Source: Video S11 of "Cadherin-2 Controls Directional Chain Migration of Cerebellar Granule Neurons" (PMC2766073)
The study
The authors film cerebellar granule cells in living, anaesthetised zebrafish embryos and test what the adhesion molecule Cadherin-2 does in their migration from the upper rhombic lip.

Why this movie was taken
It is a control for a movie of cells expressing a dominant-negative Cadherin-2. The embryos are gata1:GFP transgenics, in which granule cells express GFP (green); strong GFP begins as they start to migrate and differentiate. Scattered cells also carry a heat-shock-induced, membrane-targeted Cadherin-2 variant fused to mCherry (red), lacking ectodomains 2-4 and the cytoplasmic tail (written Cdh2Δ2-4ΔC-mCherry on the title card). Expression was induced at about 55 hours post fertilization. Confocal time-lapse, one panel with green and red overlaid; the matching figure uses dorsal-view maximum projections. A title card comes first; a clock in minutes is printed, reading 324 min in the last frame. Frame interval and scale are not given. The frames supplied do not label the rhombic lip or midbrain-hindbrain boundary.

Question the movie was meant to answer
How do cells expressing this truncated Cadherin-2 variant behave over time, compared with neighbouring cells that express only GFP?

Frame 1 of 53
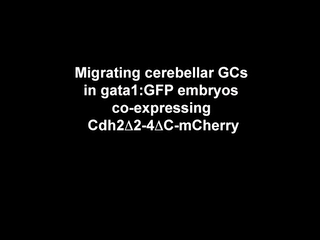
Cerebellar granule cells are excitatory neurons born in the upper rhombic lip, a dorsal germinal zone at the rear edge of the cerebellar primordium. In zebrafish, they leave it and generally travel toward the midbrain-hindbrain boundary, extending processes and pulling the nucleus and soma after them. They do so without glia, in contact with one another in chains held together by Cadherin-2 (PMC10368569). Cadherin-2 suits this: its ectodomains bind cadherin on adjacent cells in a calcium-dependent way, and its cytoplasmic tail links through catenins to actin, so a contact can bear traction.

The variant here lacks ectodomains 2-4 and the tail. It should be unable to couple to catenins or compete for them, so as a control it should be largely inert for migration. It need not be a neutral membrane paint, though: it keeps ectodomain 1, through which classical cadherins are thought to pair across cells (PMC3478510), and companion movies of this study use the same truncation to report where Cadherin-2 clusters. mCherry should therefore outline scattered cells and may also mark their cadherin contacts. Endogenous Cadherin-2 remains in these cells. If they keep pace and direction with neighbours expressing only GFP, then heat shock, membrane overexpression and the mCherry tag are unlikely to explain defects caused by the dominant-negative form.

This frame is only the title card, naming the gata1:GFP granule cells and the construct. No cells are visible, so their starting positions, shapes and motility are still unknown.

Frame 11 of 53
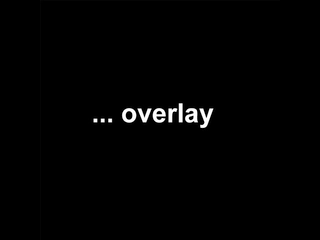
No granule cells have appeared yet. This second card only announces the overlay of the two reporters, so nothing can be said about migration.

The overlay will sort the cells by state. A cell carrying both signals should be a granule cell that has begun differentiating and also makes the truncated Cadherin-2. GFP-only neighbours are its internal comparison, sharing the same tissue, heat shock and imaging. A cell with mCherry alone could be a progenitor that has not yet switched on strong GFP, or another cell type altogether, so its failure to migrate would not count against the variant. Because GFP probably fills the cytoplasm while mCherry marks membrane, true co-expression should look like an mCherry outline around a GFP-filled soma that moves as one unit. If the images are projections, as in the matching figure, cells at different depths could overlap by chance, and shared movement is the better test.

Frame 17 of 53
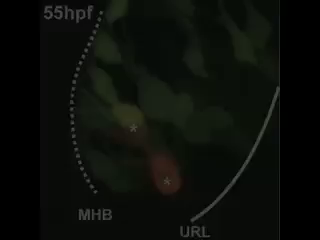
Granule cells are already spread between the upper rhombic lip (URL, solid line) and the midbrain-hindbrain boundary (MHB, dotted line), both marked here, so migration probably began before this 55 hpf view. Many GFP-only neighbours are spindle-shaped with tapered ends, and several lie close along the MHB, as expected of cells that polarise and pull the soma behind a leading process.

Two starred cells carry the truncated Cadherin-2. By the star nearer the MHB, GFP and mCherry overlap. This could be one differentiating granule cell making both, or a GFP cell lying over part of an mCherry cell. The other, farther back, is elongated and mostly mCherry, perhaps because its GFP is still weak; its identity is less certain. Faint mCherry links the two, which could be a process, contact or overlap in projection. The view is too dim to say whether mCherry outlines the somata, as membrane targeting predicts, or fills them.

This is a dim, fading-in starting view, so brightness and motility cannot yet be judged.

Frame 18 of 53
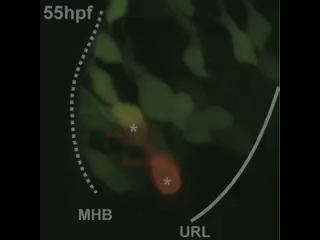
The cells have not moved: GFP-only and mCherry-carrying cells keep the same positions and outlines, and everything brightens together with the printed labels, so this is the end of a fade-in and not reporter induction.

The clearer view shows that the truncated Cadherin-2 cells are already polarised. The rear starred cell narrows at its MHB-facing end, and a fine mCherry process runs from there toward the boundary; a second leaves the mCherry region by the forward star. These are probably leading processes or filopodia sampling neighbouring surfaces, so the variant does not appear to prevent cells from extending them. Whether they support traction can only be judged once somata move.

By the forward star, GFP and mCherry coincide only in the front part, while behind lies a dimmer, mostly mCherry region. This is best read as one mCherry cell partly covered by a bright GFP neighbour: in the study's mCherry-only view of the same cells, the signal forms a single soma with a dark, nucleus-sized centre whose front end lies beneath the GFP cell.

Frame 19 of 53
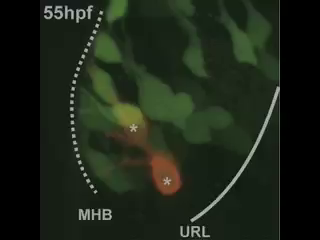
The granule cells have not moved. Somata and processes keep their places while cells and labels brighten together, so this is still the fade-in and says nothing about motility.

The brighter view helps identify the cells, though. The rear starred cell now shows a browner interior with a redder mCherry rim along its trailing side, so the truncated Cadherin-2 probably does reach the membrane, around a cytoplasm containing weak GFP, as in a granule cell early in differentiation.

mCherry also tints both ends of the spindle-shaped GFP cell ahead of the forward star. The forward mCherry cell's leading process most likely runs along that neighbour toward the MHB: in the study's mCherry-only view of the same cells, one unbroken process leaves the starred soma and extends more than a soma length, to beyond the spindle's far end. That places the variant along the flank of a GFP cell in front, where a cell moving in a chain would make its contacts, although contact itself cannot be proved in projection.

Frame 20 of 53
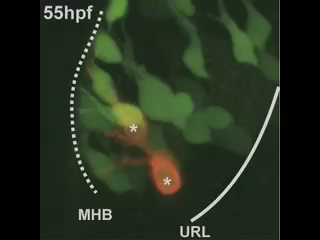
The granule cells hold the same positions and outlines while cells and labels brighten together, so this is still the fade-in and there is no migration to compare yet.

What the clearer view adds is reach. The rear starred cell's fine mCherry process can now be followed about as far as a GFP-only soma near the MHB, several times farther than the process is wide. It was probably there all along and simply too dim to trace. A process this long would let the cell sample neighbours well ahead of its soma. If it touches that GFP cell, the truncated Cadherin-2 would sit at the contact beside the cell's own Cadherin-2, though overlap in projection is equally possible.

By the forward star, mCherry continues as a thin edge alongside the double-labelled soma, facing its large GFP neighbour. That fits membrane wrapping one cell, but a second cell lying beneath is not excluded.

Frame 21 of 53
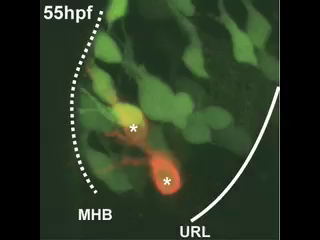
The granule cells hold their places, and with the printed labels now close to full white the fade-in is essentially complete. This is therefore the 55 hpf starting state: both starred cells sit between the URL and MHB with processes already directed toward the MHB, while GFP-only neighbours lie both ahead of and behind them.

The forward starred cell is a little clearer. Its mCherry edge runs from the dim rear part up along the flank of the brighter GFP region, and the rear part has the same brownish interior as the other starred cell. This favours one rounded soma with truncated Cadherin-2 at its membrane and weak GFP inside, partly overlapped by a brighter GFP neighbour in projection, though two mCherry cells remain possible. A tapering mCherry bridge still joins it to the rear starred cell, probably a process or a contact between them. Whether it stretches, shortens or breaks once the somata move should show which.

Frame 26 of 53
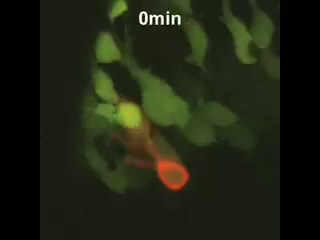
The granule cells now enter the timed sequence at 0 min, in a different arrangement from the annotated 55 hpf view. That held still was taken shortly before: a companion movie of the same cells places it about 12-24 min earlier, so these differences are early reshaping rather than a long gap.

The rear cell is rounder, with a sharp mCherry rim around a weakly GFP-positive interior. This strengthens the case that the truncated Cadherin-2 reaches the membrane of an early differentiating granule cell. Its MHB-directed process is now traceable over only a short distance and its soma sits slightly farther back, which could mean retraction and soma relaxation, or simply different optical planes.

Ahead of it, the forward mCherry cell has stretched into a dim, elongated soma reaching back toward the rear cell, while the compact, bright GFP soma stands more clearly apart at its front, so these are probably two overlapping cells. The mCherry bridge to the rear cell persists. Several GFP-only neighbours have also changed outline, so reshaping is not peculiar to variant-expressing cells.

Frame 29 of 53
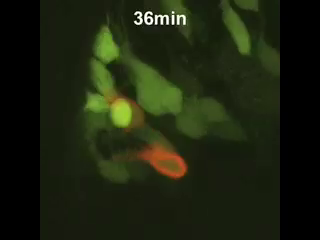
The forward cell carrying the truncated Cadherin-2 is the first to make a clear advance. Its dim mCherry-rimmed soma draws up beside the bright GFP cell, mostly within the first 12 min, then slows as it rounds up; by 36 min its trailing end has gained about two-thirds of a soma diameter on the large GFP-only group. A short MHB-facing side process, already present in the annotated still, is largely withdrawn by 36 min, while mCherry builds up ahead, against the next GFP neighbour. The companion mCherry-only view shows the leading process still running along that neighbour. Rear shortening behind a retained front process suggests actomyosin-driven soma translocation with rear contacts released; neither actomyosin nor adhesion is shown directly.

The bright GFP cell stays nearly in place and loses much of its mCherry overlap, so they are probably two cells, and the apparent double label was largely projection. The bridge to the rear cell disappears by 12 min, so it was no lasting tether.

The rear cell elongates and its process base thickens, while its net shift equals that of nearby GFP-only cells. That could be tissue drift or migration in step with them.

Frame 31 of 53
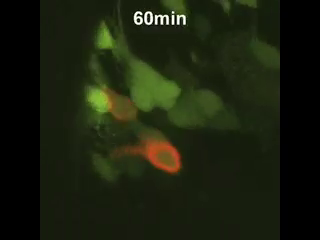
The granule cell that advances clearly here is the bright GFP neighbour, not the truncated Cadherin-2 cell beneath it. Between 36 and 48 min, its rounded soma appears to slip about one cell diameter toward the MHB, where bright GFP now overlaps a previously dimmer cell; loss from the imaged depth plus brightening of that other cell is less likely. This confirms they were separate cells.

The forward mCherry cell is left exposed as a single soma with weak GFP inside, tapering by 60 min toward the bright cell. It shifts little beyond the drift shared by its neighbours, so it is probably pausing after its burst. A spindle-shaped GFP-only cell farther off slides along its own axis almost out of view, mostly after 48 min, so saltatory movement occurs without the variant too.

The rear mCherry cell also largely drifts with the tissue. Its soma rounds and its MHB-directed process becomes sharper and thinner, keeping its polarity without soma translocation.

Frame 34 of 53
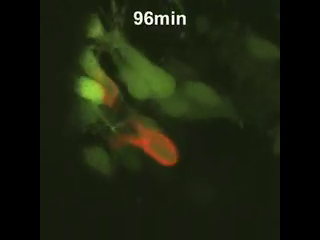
The forward cell carrying the truncated Cadherin-2 ends its pause and advances again. It gains somewhat on its neighbours, mainly by 72 min, then narrows, with a fresh mCherry process pointing ahead at 84 min. By 96 min it lies alongside the bright GFP cell with its front against, or overlapping, the next GFP neighbour. Its long axis has swung toward the row of GFP cells near the MHB, so it is probably steering along them. mCherry collects in bright patches on the side facing the bright GFP cell, as expected if the variant gathers at Cadherin-2 contacts between neighbours, although overlap could add to it. A faint mCherry tail behind it at 84 min has largely gone by 96 min, consistent with rear release.

The rear cell still moves mainly in step with its neighbours, but its soma elongates, its process base thickens, and a second short process forms beside the dim GFP cell from 72 min. It is probably exploring a new contact.

The bright GFP cell stays on the MHB side of the forward cell. It dims at 72 and 84 min and recovers by 96 min together with a GFP cell farther along the row, so this is a depth change and not loss of reporter. A fine GFP process trails back from it toward the rear cell.

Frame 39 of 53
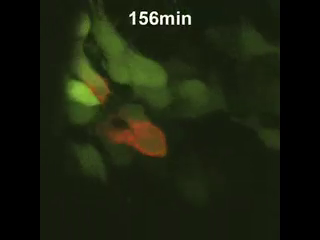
The rear cell carrying the truncated Cadherin-2 reshapes its leading side while its soma makes no clear advance of its own. Its slim process base widens from about 120 min and the soma fills into it, while the visible process shortens and by 156 min ends in two short mCherry arms around a dark gap. One arm borders the dim GFP neighbour, which also shifts forward. Cytoplasm is probably moving into the leading process, although tilt in depth could contribute; the trailing end gains little on neighbouring cells.

The forward mCherry cell also mostly keeps station with its neighbours. It rounds by 132 min, then narrows again between the bright GFP cell and the next GFP neighbour, consistent with another pause. Its mCherry is strongest on the side pressed against the bright GFP cell, most sharply at 120-132 min, which suggests that the variant gathers along this lateral contact. GFP at its front brightens at 144 min together with other MHB-side cells, so that step is probably imaging depth.

GFP-only cells also change little in place, but the large pair lengthens toward the MHB and a rear cell enters with a process ahead of it. Intermittent movement is therefore common to both groups.

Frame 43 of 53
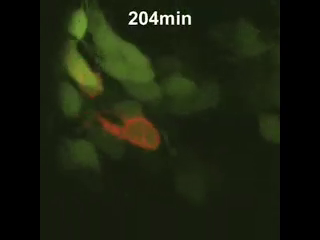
The rear cell carrying the truncated Cadherin-2 is extending its leading process again rather than moving its soma ahead of its neighbours. From 168 min one arm sharpens into a narrow process directed toward the MHB, and by 204 min its tip has gained more ground than the shared shift. The soma rounds up behind a distinct neck, so the variant clearly permits renewed protrusion. An mCherry line crosses this soma from 192 min; it could be internal membrane, a fold or an overlapping cell, and without a furrow it does not show division.

The bright GFP cell beside the forward mCherry cell dims by 168 min and is gone by 180 min, probably out of the imaged depth or elsewhere. It does not simply slide over the forward cell, whose own GFP is unchanged at 180 min. At 192 min GFP in the forward cell rises by about a third in one step, together with the compact GFP cell ahead, so most of this rise is a depth change; the forward cell is probably a GFP-expressing granule cell whose signal is now better sampled. Its front then meets, or overlaps, the tail of that GFP cell at 192-204 min. It gains little beyond the shared shift, while the large GFP-only pair's trailing end advances somewhat more, so pausing and small advances continue.

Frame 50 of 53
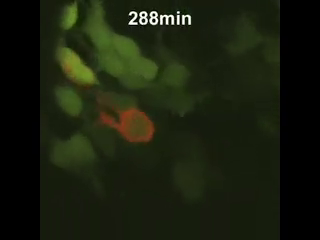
The rear cell carrying the truncated Cadherin-2 keeps remodelling its leading side with only modest soma movement. Its narrow process shortens and thickens by 228 min, then forks again by 252 min, one arm bordering the dim GFP neighbour. Its rounded soma advances only a fraction of its diameter, much like the GFP-only group beside it. It is probably testing contacts without gaining on its neighbours.

The forward cell touches the row ahead intermittently. A GFP-bright front links it to the tail of the compact GFP cell at 240-264 min, with gaps at 216-228 and again at 276-288 min. Repeated probing would do this, but the row also brightens at 240 min and the cell ahead fades by 276 min, so imaging depth probably contributes. Its mCherry cap at the rear shrinks mostly by 252 min, while strong GFP extends almost to the trailing edge; the two signals stay together through 288 min, which favours one co-expressing cell, though stable stacking could look alike. It keeps its MHB-directed polarity and shows no burst.

GFP-only cells also mostly reshape. Deepening clefts show that the "large pair" is at least three closely packed somata, and the cell nearest the URL side with a trailing process lengthens it from 252 min.

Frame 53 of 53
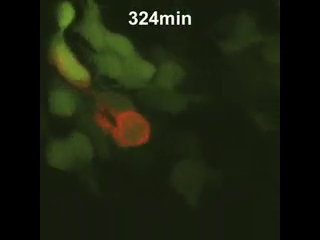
The forward cell carrying the truncated Cadherin-2 rejoins the row of granule cells ahead. Its MHB-facing end closes on the GFP-only cell in front from 300 min and by 324 min meets, or overlaps, that cell's narrowed tail. This restores the link seen at 240-264 min and is not a first contact, and because the cell ahead also brightens at 300 min, part of the apparent lengthening may be depth. Its rear gains little beyond the shared shift. The leading process may still use that neighbour as substrate. GFP and mCherry still move together, which favours one co-expressing cell, and a thin mCherry tail reappears behind it.

The rear cell keeps its forked leading side, with arms that broaden around the dark gap, while its soma rounds. Since 0 min it has travelled about two of its own soma diameters in the same direction as the large GFP-only group, which moved equally far, so it has neither gained nor fallen behind.

GFP-only neighbours also mostly reshape in place; one near the URL side sharpens a trailing point. Overall, variant-expressing cells keep MHB-directed polarity and the pace of their neighbours, and one made a clear early advance, consistent with an inert control. Two cells cannot exclude a subtle slowing, and how much of the shared shift is tissue movement stays open.

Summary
Cerebellar granule cells leave the upper rhombic lip (URL) and travel toward the midbrain-hindbrain boundary (MHB) in contact with one another, as chains held by Cadherin-2 (PMC10368569). The variant here lacks the tail that links Cadherin-2 to actin. Two cells carrying it are polarised toward the MHB from 0 min. The forward cell advanced mostly in the first 12 min, withdrawing a side process by 36 min. It paused, moved again by 72 min, and swung alongside the GFP row by 96 min, with mCherry concentrated on the side facing a bright GFP neighbour (clearest at 120–132 min). It then mainly kept pace, its front linking to the GFP cell ahead at 192–204, 240–264 and 312–324 min. The rear cell repeatedly extended, shortened and forked its leading side (about 120–156, 168–204 and 228–252 min) while its soma moved in step with GFP-only cells. GFP-only neighbours also mostly reshaped, with occasional advances. Traction and actomyosin were not shown directly.

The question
Cells making the truncated variant behave much like their GFP-only neighbours. Between 0 and 324 min (frames 26 and 53) the rear cell moved about two soma diameters, as far and in the same direction as the large GFP-only group; the forward cell moved nearly three, with its clearest gain by frame 29. Both stay polarised and protrusive (frames 34, 39, 43, 50, 53), so no gross defect in direction or motility is evident, as expected of an inert control. In the dominant-negative companion movie, by contrast, mCherry cells remain clustered near the URL. The shared shift has the direction of cohesive wild-type migration in another companion movie, but some is probably tissue or field movement: MHB-side cells end beyond where the boundary was drawn, though blurred cells nearer the URL shifted only about half as far over 96–192 min. Two cells and projection overlap leave subtle effects unresolved.

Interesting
First, the rear cell's leading side forks around a dark gap, with one arm bordering a dim GFP neighbour (156, 252–324 min). It may be choosing between contacts or wrapping an unlabelled cell. I am confident of the fork, unsure of its cause. Labelling all membranes and imaging in three dimensions would show what fills the gap.

Second, the variant is not spread evenly: the forward cell's mCherry is strongest at its front early and then along the flank facing a GFP neighbour. Companion movies use this truncation as a reporter of Cadherin-2 clusters, so it may be marking a migrating contact. Confidence is moderate, as projection overlap adds signal there. A plain membrane marker in the same cell would test it. The forward cell's stronger GFP from 192 min is not evidence of rising gata1:GFP expression, because the cell ahead brightened in the same step.

Third, the forward cell is linked to the tail of the GFP-only cell ahead, loses the link, and regains it, suggesting granule cells use one another as substrate. Confidence is moderate for alignment, low for guidance, since the row's brightness changes at similar times. Ablating the cell ahead, or imaging functional fluorescent Cadherin-2 at that contact, would test whether it steers or supports the follower.

